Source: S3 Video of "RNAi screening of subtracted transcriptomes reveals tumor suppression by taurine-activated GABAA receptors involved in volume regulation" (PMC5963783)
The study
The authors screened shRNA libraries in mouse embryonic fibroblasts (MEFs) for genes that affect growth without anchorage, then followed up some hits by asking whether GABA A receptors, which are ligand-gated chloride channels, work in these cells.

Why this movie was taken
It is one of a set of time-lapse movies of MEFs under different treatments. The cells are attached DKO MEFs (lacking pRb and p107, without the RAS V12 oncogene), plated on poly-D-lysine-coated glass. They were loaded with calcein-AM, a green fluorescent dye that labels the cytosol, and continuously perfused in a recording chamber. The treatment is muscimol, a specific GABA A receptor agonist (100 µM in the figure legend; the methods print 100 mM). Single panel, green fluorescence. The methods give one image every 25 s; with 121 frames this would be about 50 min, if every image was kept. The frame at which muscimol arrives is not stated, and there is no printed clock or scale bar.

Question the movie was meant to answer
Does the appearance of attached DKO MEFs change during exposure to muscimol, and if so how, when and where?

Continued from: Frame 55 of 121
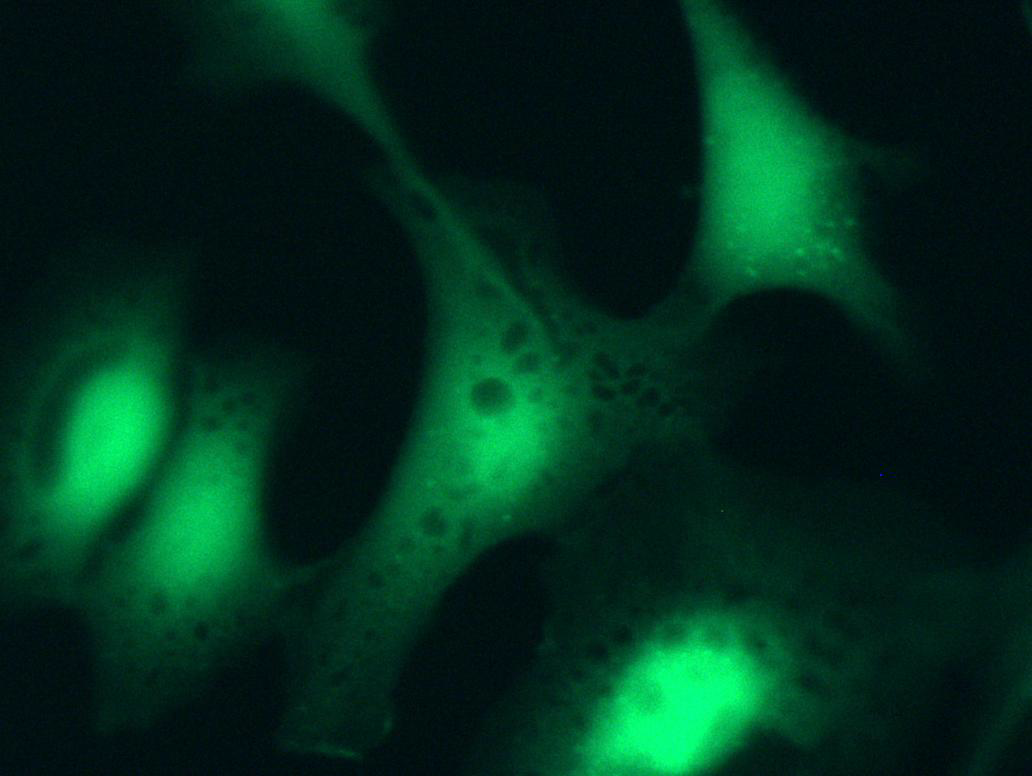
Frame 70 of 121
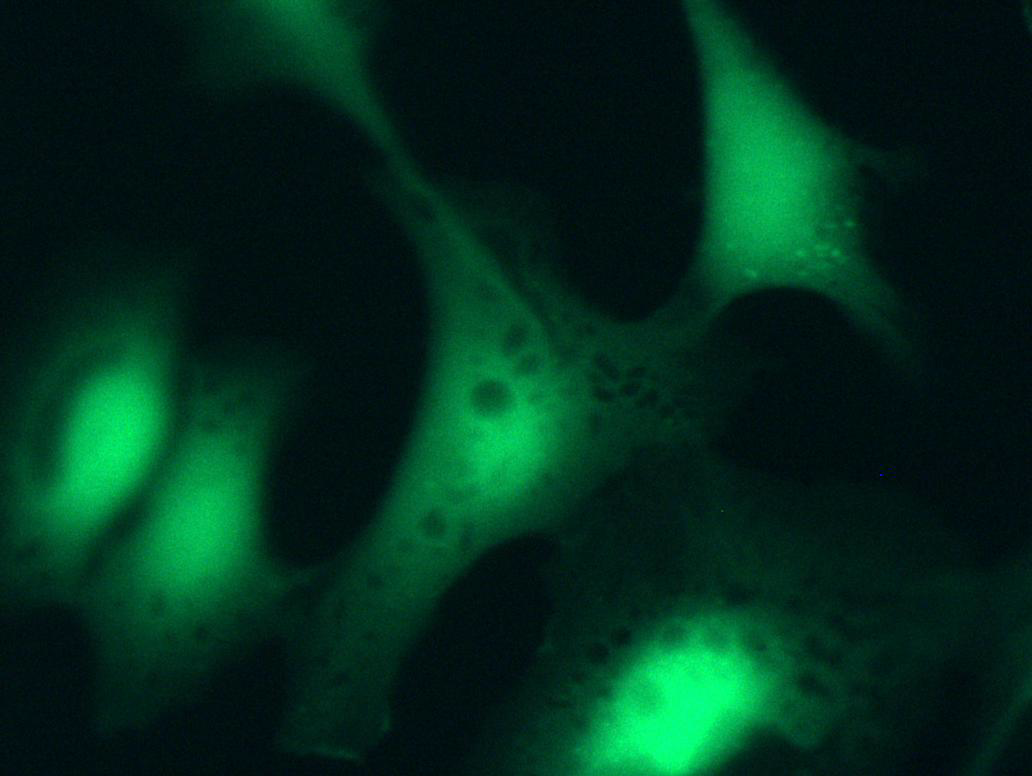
The fibroblasts hold volume and attachment for roughly six more minutes (if no images were dropped). They keep their calcein, concave edges and contacts, and none rounds, blebs or retracts, so membrane integrity and the balance of adhesion and tension persist.

The inner left cell's peripheral compartments fade gradually, while the thin cytoplasm on the lower cell's right keeps its ring of compartments. This is again slow focal drift, and gives no evidence that one cell loses vacuoles while another makes them.

The central cell's large perinuclear compartment and its smaller neighbours keep their size and place despite softer rims, which argues against continuing osmotic swelling. In its right-hand arm, the compartments remain a cluster of separate, somewhat elongated bodies with unchanged spacing and no fusion, so they behave as one anchored group. The upper-right cell keeps puncta along its right flank, so these are probably lasting organelles held in that region.

A muscimol response remains undetected, though volume changes in cell height could be missed.

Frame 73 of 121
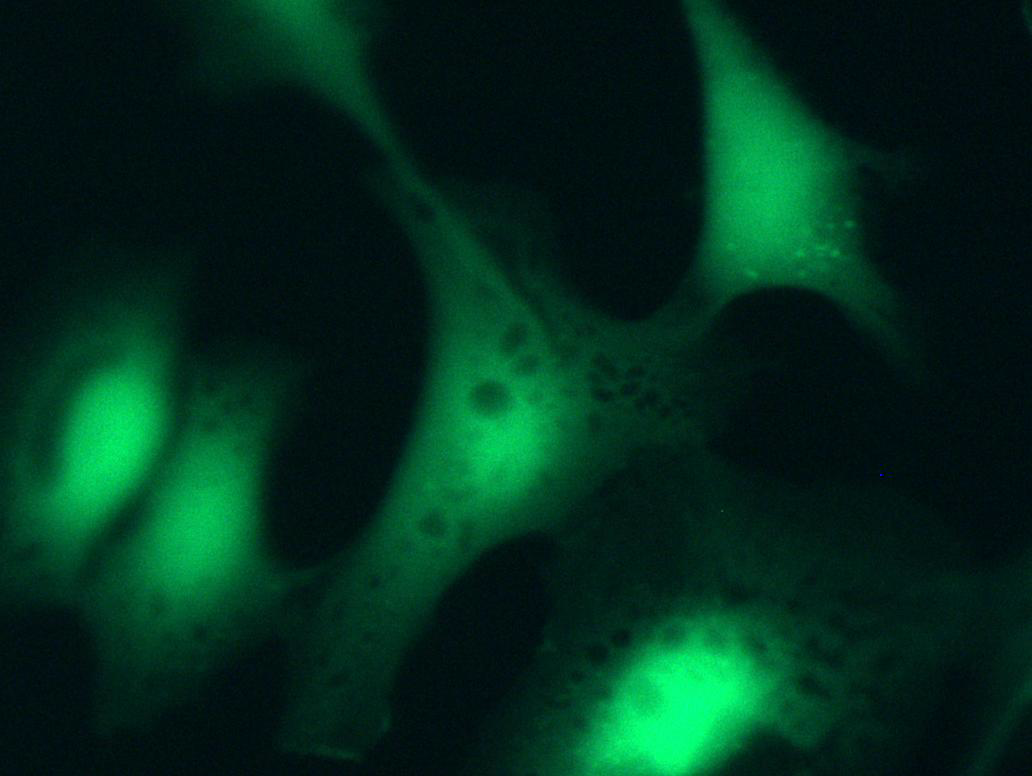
The fibroblasts do not visibly change state over these three intervals (about 75 s if no images were dropped). They keep their calcein, concave edges and contacts, so there is still no sign of leakage, retraction or net water movement large enough to alter their outlines.

The upper-right cell's puncta stay in place along its lower right flank, as they have done for many minutes. In other cells, motor-driven endolysosomes can cross many micrometres in this time, so these organelles are probably tethered or confined by crowded cytoplasm.

In the central cell's right-hand arm, the compartments stay separate and keep their arrangement, without fusion. The large perinuclear compartment keeps its rounded outline and size. The left pair's faint compartments and the lower cell's ring also persist, so no muscimol response is identifiable.

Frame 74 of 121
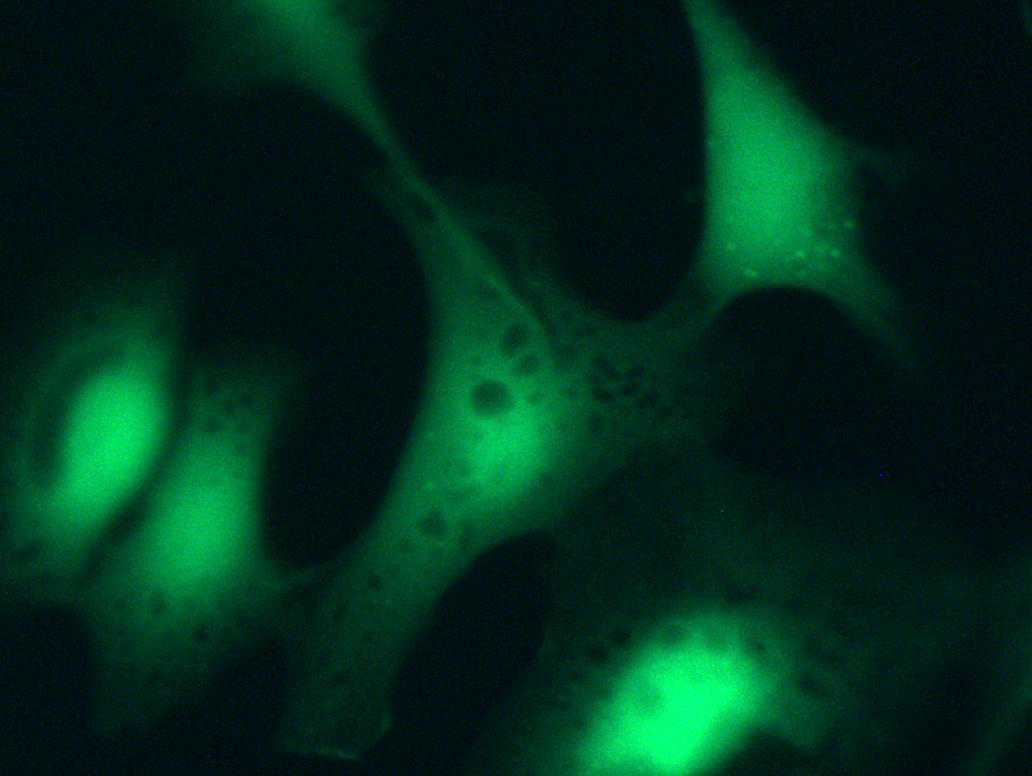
The fibroblasts do not change state in this single step (about 25 s if no images were dropped). They keep their concave edges and contacts, and no cell body swells, shrinks or retracts, so any muscimol-driven chloride flux has moved no detectable water.

Their compartments return in the now familiar refocusing pattern, about eight minutes after the last one: the inner left cell shows its peripheral ones at both ends again, while the lower cell's ring softens. The same organelles reappearing so late supports long-lived vacuoles or droplets over repeated rounds of formation and loss.

The central cell's large perinuclear compartment has a crisper rim at unchanged size. Its right-hand arm keeps separate compartments, the outermost fading with focus. In the upper-right cell, the same main puncta hold their positions along the lower right flank, which again suggests confinement.

As at an earlier refocus, cells across the field dim by almost 4% in this one step. So even a loss fits extra light exposure or skipped time around refocusing better than leakage from a particular cell.

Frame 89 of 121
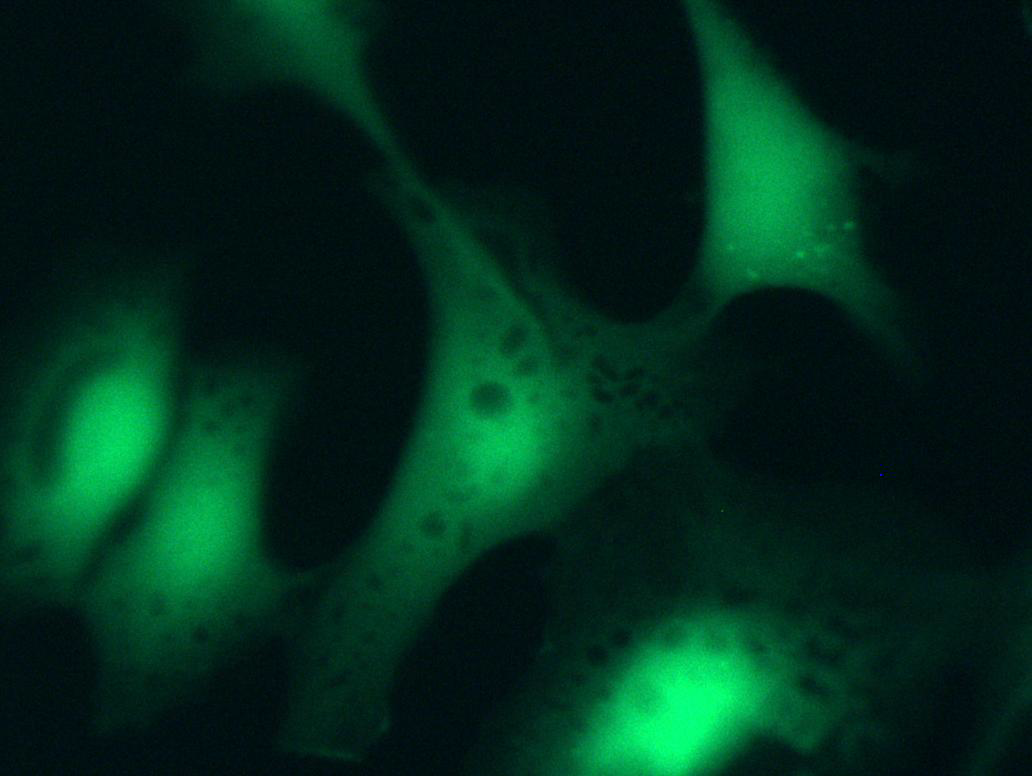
The fibroblasts hold their volume and attachment for another six minutes or so (if no images were dropped). They keep their calcein, concave edges and contacts, so any chloride flux through GABA A receptors still moves no detectable water.

The inner left cell's peripheral compartments soften, but several remain recognisable at both ends. Two rounded ones near its lower end stay almost in place, which supports long-lived vacuoles or droplets beneath the focal drift. The lower cell keeps its ring of compartments with no clear additions.

In the central cell, the large perinuclear compartment keeps its size. Its right-hand arm keeps separate compartments at unchanged spacing, and small ones toward the thin end become distinct again, which focus could explain. No fusion is seen.

The upper-right cell's main puncta hold nearly the same positions, although one on its right flank fades early in the interval. That punctum may have moved in depth, lost its dye or fused with another organelle; the rest still look tethered or confined.

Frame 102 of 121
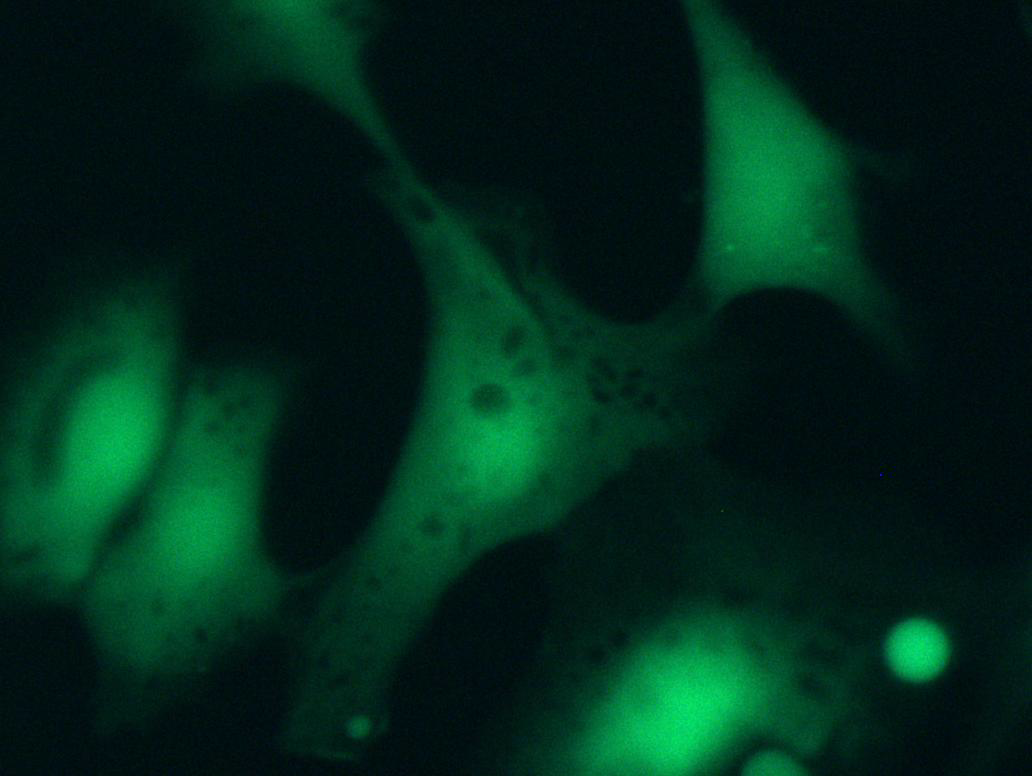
The fibroblasts have begun to bleb, the first clear change in their state. About 100 s into this interval (if no images were dropped), the lower cell puts out two calcein-filled spheres almost together, one from its thin right lamella and one beside its thick centre. The first grows steadily for nearly four minutes without retracting, staying at nearly one position; the second grows and then levels off. A third, small one appears at the central cell's lower tip at the end. Each probably marks membrane detached from its actin cortex and inflated by cytosol, and retained dye shows that the bleb membranes hold.

In other cells, contractile blebs expand for 10-30 s and retract over 1-2 min (PMC4632591), so this sustained growth suggests continuing fluid inflow or a weakened cortex. The lower cell's thick centre loses at least a fifth of its calcein signal. The bleb-free upper-right cell loses about 14%, much faster than before, partly in abrupt steps shared across cells. Cytosol transfer and dilution therefore cannot explain all the dimming; dye loss through stressed membranes or extra light exposure probably contributes. Muscimol-driven chloride and water entry is plausible, but light damage is not excluded. The left pair and upper-right cell show no blebs yet.

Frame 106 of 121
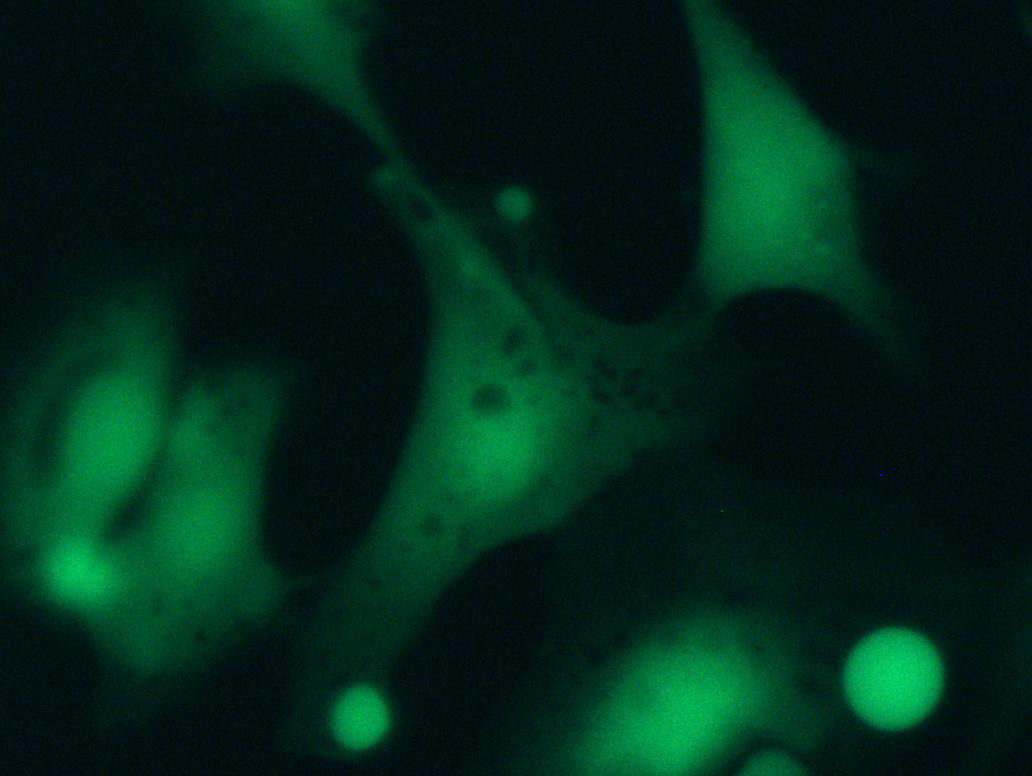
The blebbing spreads to more cells and accelerates over about 100 s (if no images were dropped). The lower cell's right bleb widens by about two-thirds, roughly 4.5-fold in volume if spherical, and its centre shifts toward the cell body; the one at the central cell's lower tip nearly triples in diameter. The bleb beside the lower cell's thick centre stops growing and dims, so inflation is local. The far-left cell now bulges brightly at its lower end, blurred and so probably above the focal plane. The central cell's upper lamella puts out a new sphere, and a small swelling brightens on the opposite edge of that arm.

The lower right bleb's total dye signal rises about 2.7-fold, so dyed cytosol must be flowing in, not water alone. Its volume rises more, so water or dye-poor fluid probably enters too. The lower cell's and left pair's bodies dim faster than the bleb-free upper-right cell does, fitting cytosol transfer on top of a general dye loss. The growing blebs show no retraction, so cortex has probably not reassembled beneath them.

Near-simultaneous onset in separate cells suggests a shared trigger, such as muscimol or accumulated light damage.

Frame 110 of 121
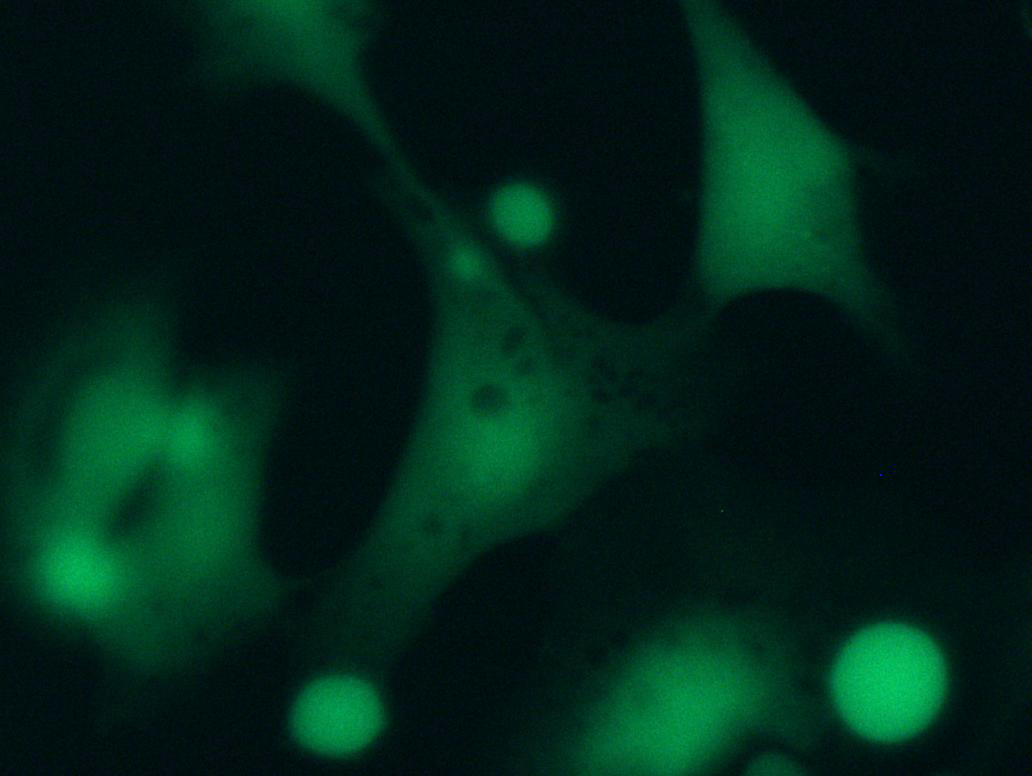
The fibroblasts keep inflating their main blebs over about 100 s (if no images were dropped), while two smaller ones fail. The central cell's upper bleb nearly doubles in diameter and the one at its lower tip widens by a little under half. The lower cell's large right bleb widens only about 17%, but on a sphere that size this adds nearly as much volume as before, so inflow has barely slowed. A bright swelling appears between the left pair, blurred and so probably a bleb above the focal plane, and a smaller one brightens on the central cell's upper arm.

By contrast, the small swelling on that arm's outer edge fades within two intervals, probably by retracting or draining back into the cell. The bleb beside the lower cell's thick centre keeps its outline but loses about a third of its signal, faster than its large neighbour, so dye may be leaking or flowing out of it. The main blebs stay smooth and none retracts, as expected of membrane lacking a contractile cortex. The cell bodies hold their spread outlines while the left pair and central cell dim by about a fifth and the bleb-free upper-right cell by about a tenth.

Few, large, persistent blebs on spread cells resemble osmotic swelling or injury more than typical apoptosis, where cells round up and bleb dynamically. The central cell's large perinuclear compartment does not swell. The upper-right cell remains bleb-free, so sensitivity differs. Muscimol and light damage remain unresolved.

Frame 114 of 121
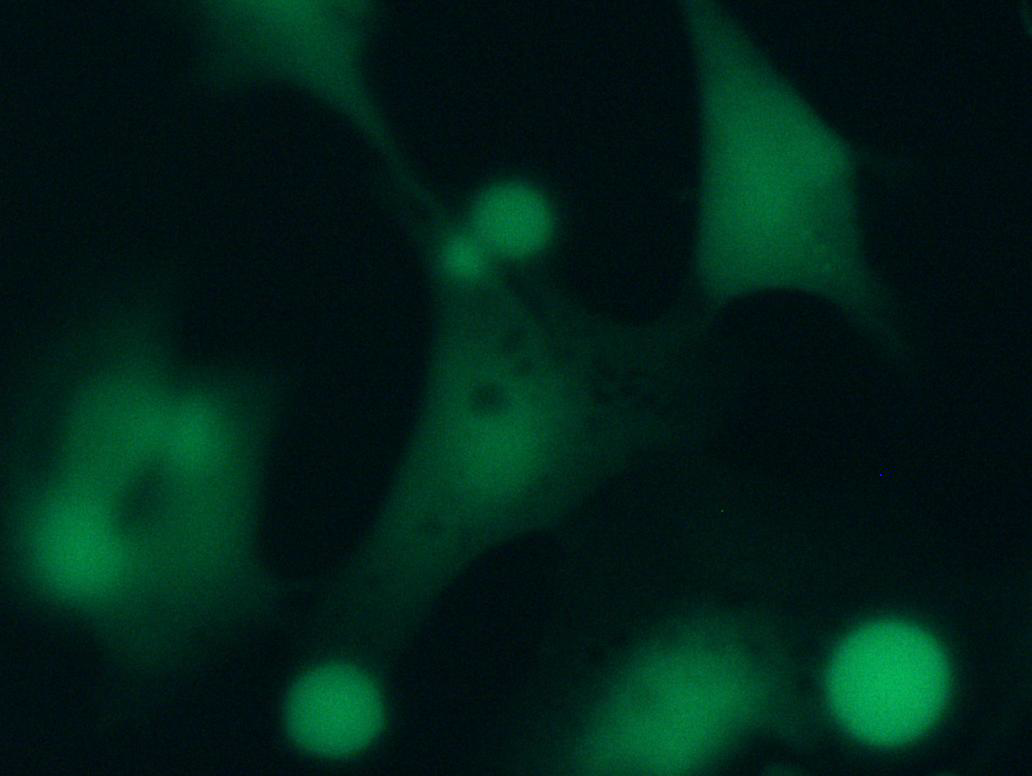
The fibroblasts keep feeding their large blebs over about 100 s (if no images were dropped), but the older blebs are slowing. The lower cell's large bleb widens only about 7%, adding a little over half the volume it gained in the last interval. Its total dye signal levels off, so late growth probably comes from water or dye-poor fluid, or dye loss now balances inflow. The central cell's tip bleb also slows. Falling driving pressure or rising membrane tension could do this. The central cell's younger upper bleb still widens by about a quarter, roughly doubling its volume, and comes to overlap the smaller arm bleb, with no visible fusion. The far-left bleb broadens and dims toward the gap between the left pair.

The bleb-free upper-right cell loses about 15% of its signal too, so dye loss or bleaching contributes everywhere, which weakens the case for cytosol transfer. The small bleb beside the lower cell's thick centre keeps dimming and its rounded top sinks to the field edge, leaving only a faint cap. The cell beside it does not move, so shrinkage or draining is likelier than a shift of view. The other blebs' well-defined outlines argue against outright rupture. The central cell's large compartment does not swell, and the trigger remains unresolved.

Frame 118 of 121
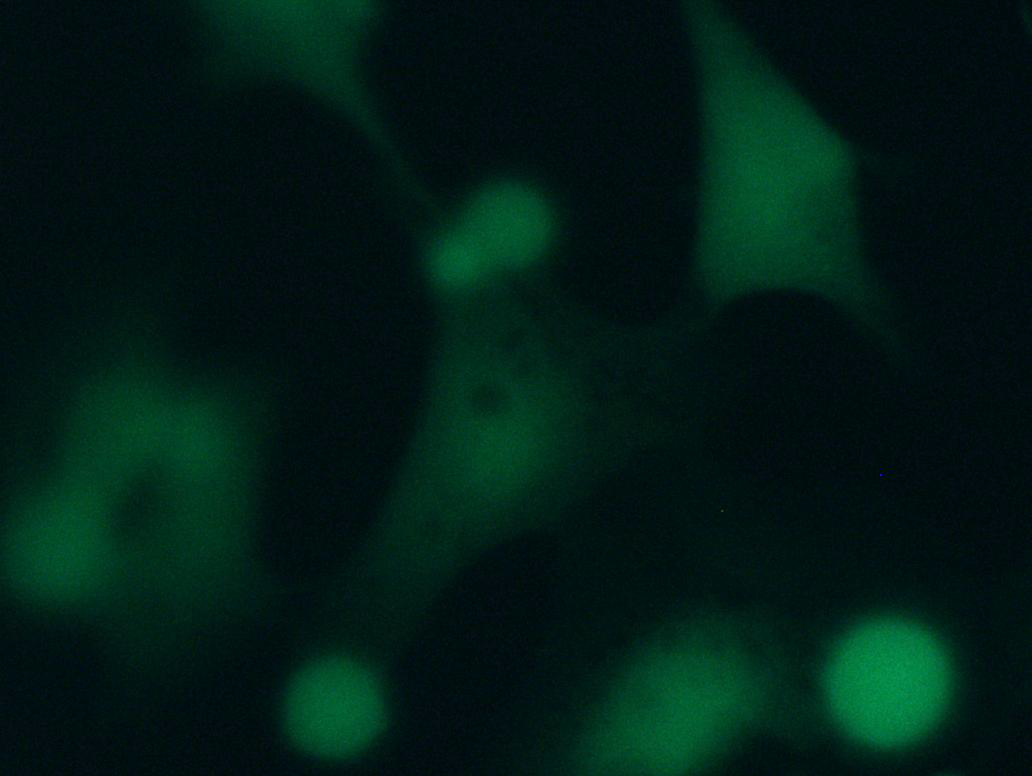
The fibroblasts have nearly stopped enlarging their established blebs over about 100 s (if no images were dropped). The lower cell's large bleb and the central cell's tip bleb widen by only a few percent, so inflow may be approaching balance with membrane tension, although softer focus limits measurement. On the central cell's upper arm, the smaller bleb still expands and joins its neighbour in a waisted, two-lobed outline. The lobes may be overlapping or connected through the cell; membrane fusion is not demonstrated.

The far-left bleb extends outward from the left pair as it dims. Its blurred base leaves growth and tilting, perhaps under perfusion flow, both possible.

All the cells lose calcein signal, the bleb-free upper-right one by about a fifth and the central one by more. The large bleb's total signal now falls by about 14% while its size barely changes, which points to bleaching, gradual dye leakage or defocus more than dilution. In hypotonically swollen hamster cells, calcein likewise leaks out as membrane tension ruptures the surface briefly (PMC7750460). The last trace of the bleb beside the lower cell's thick centre disappears, but no large bleb collapses, and the central cell's large compartment remains without obvious swelling. The trigger remains unresolved.

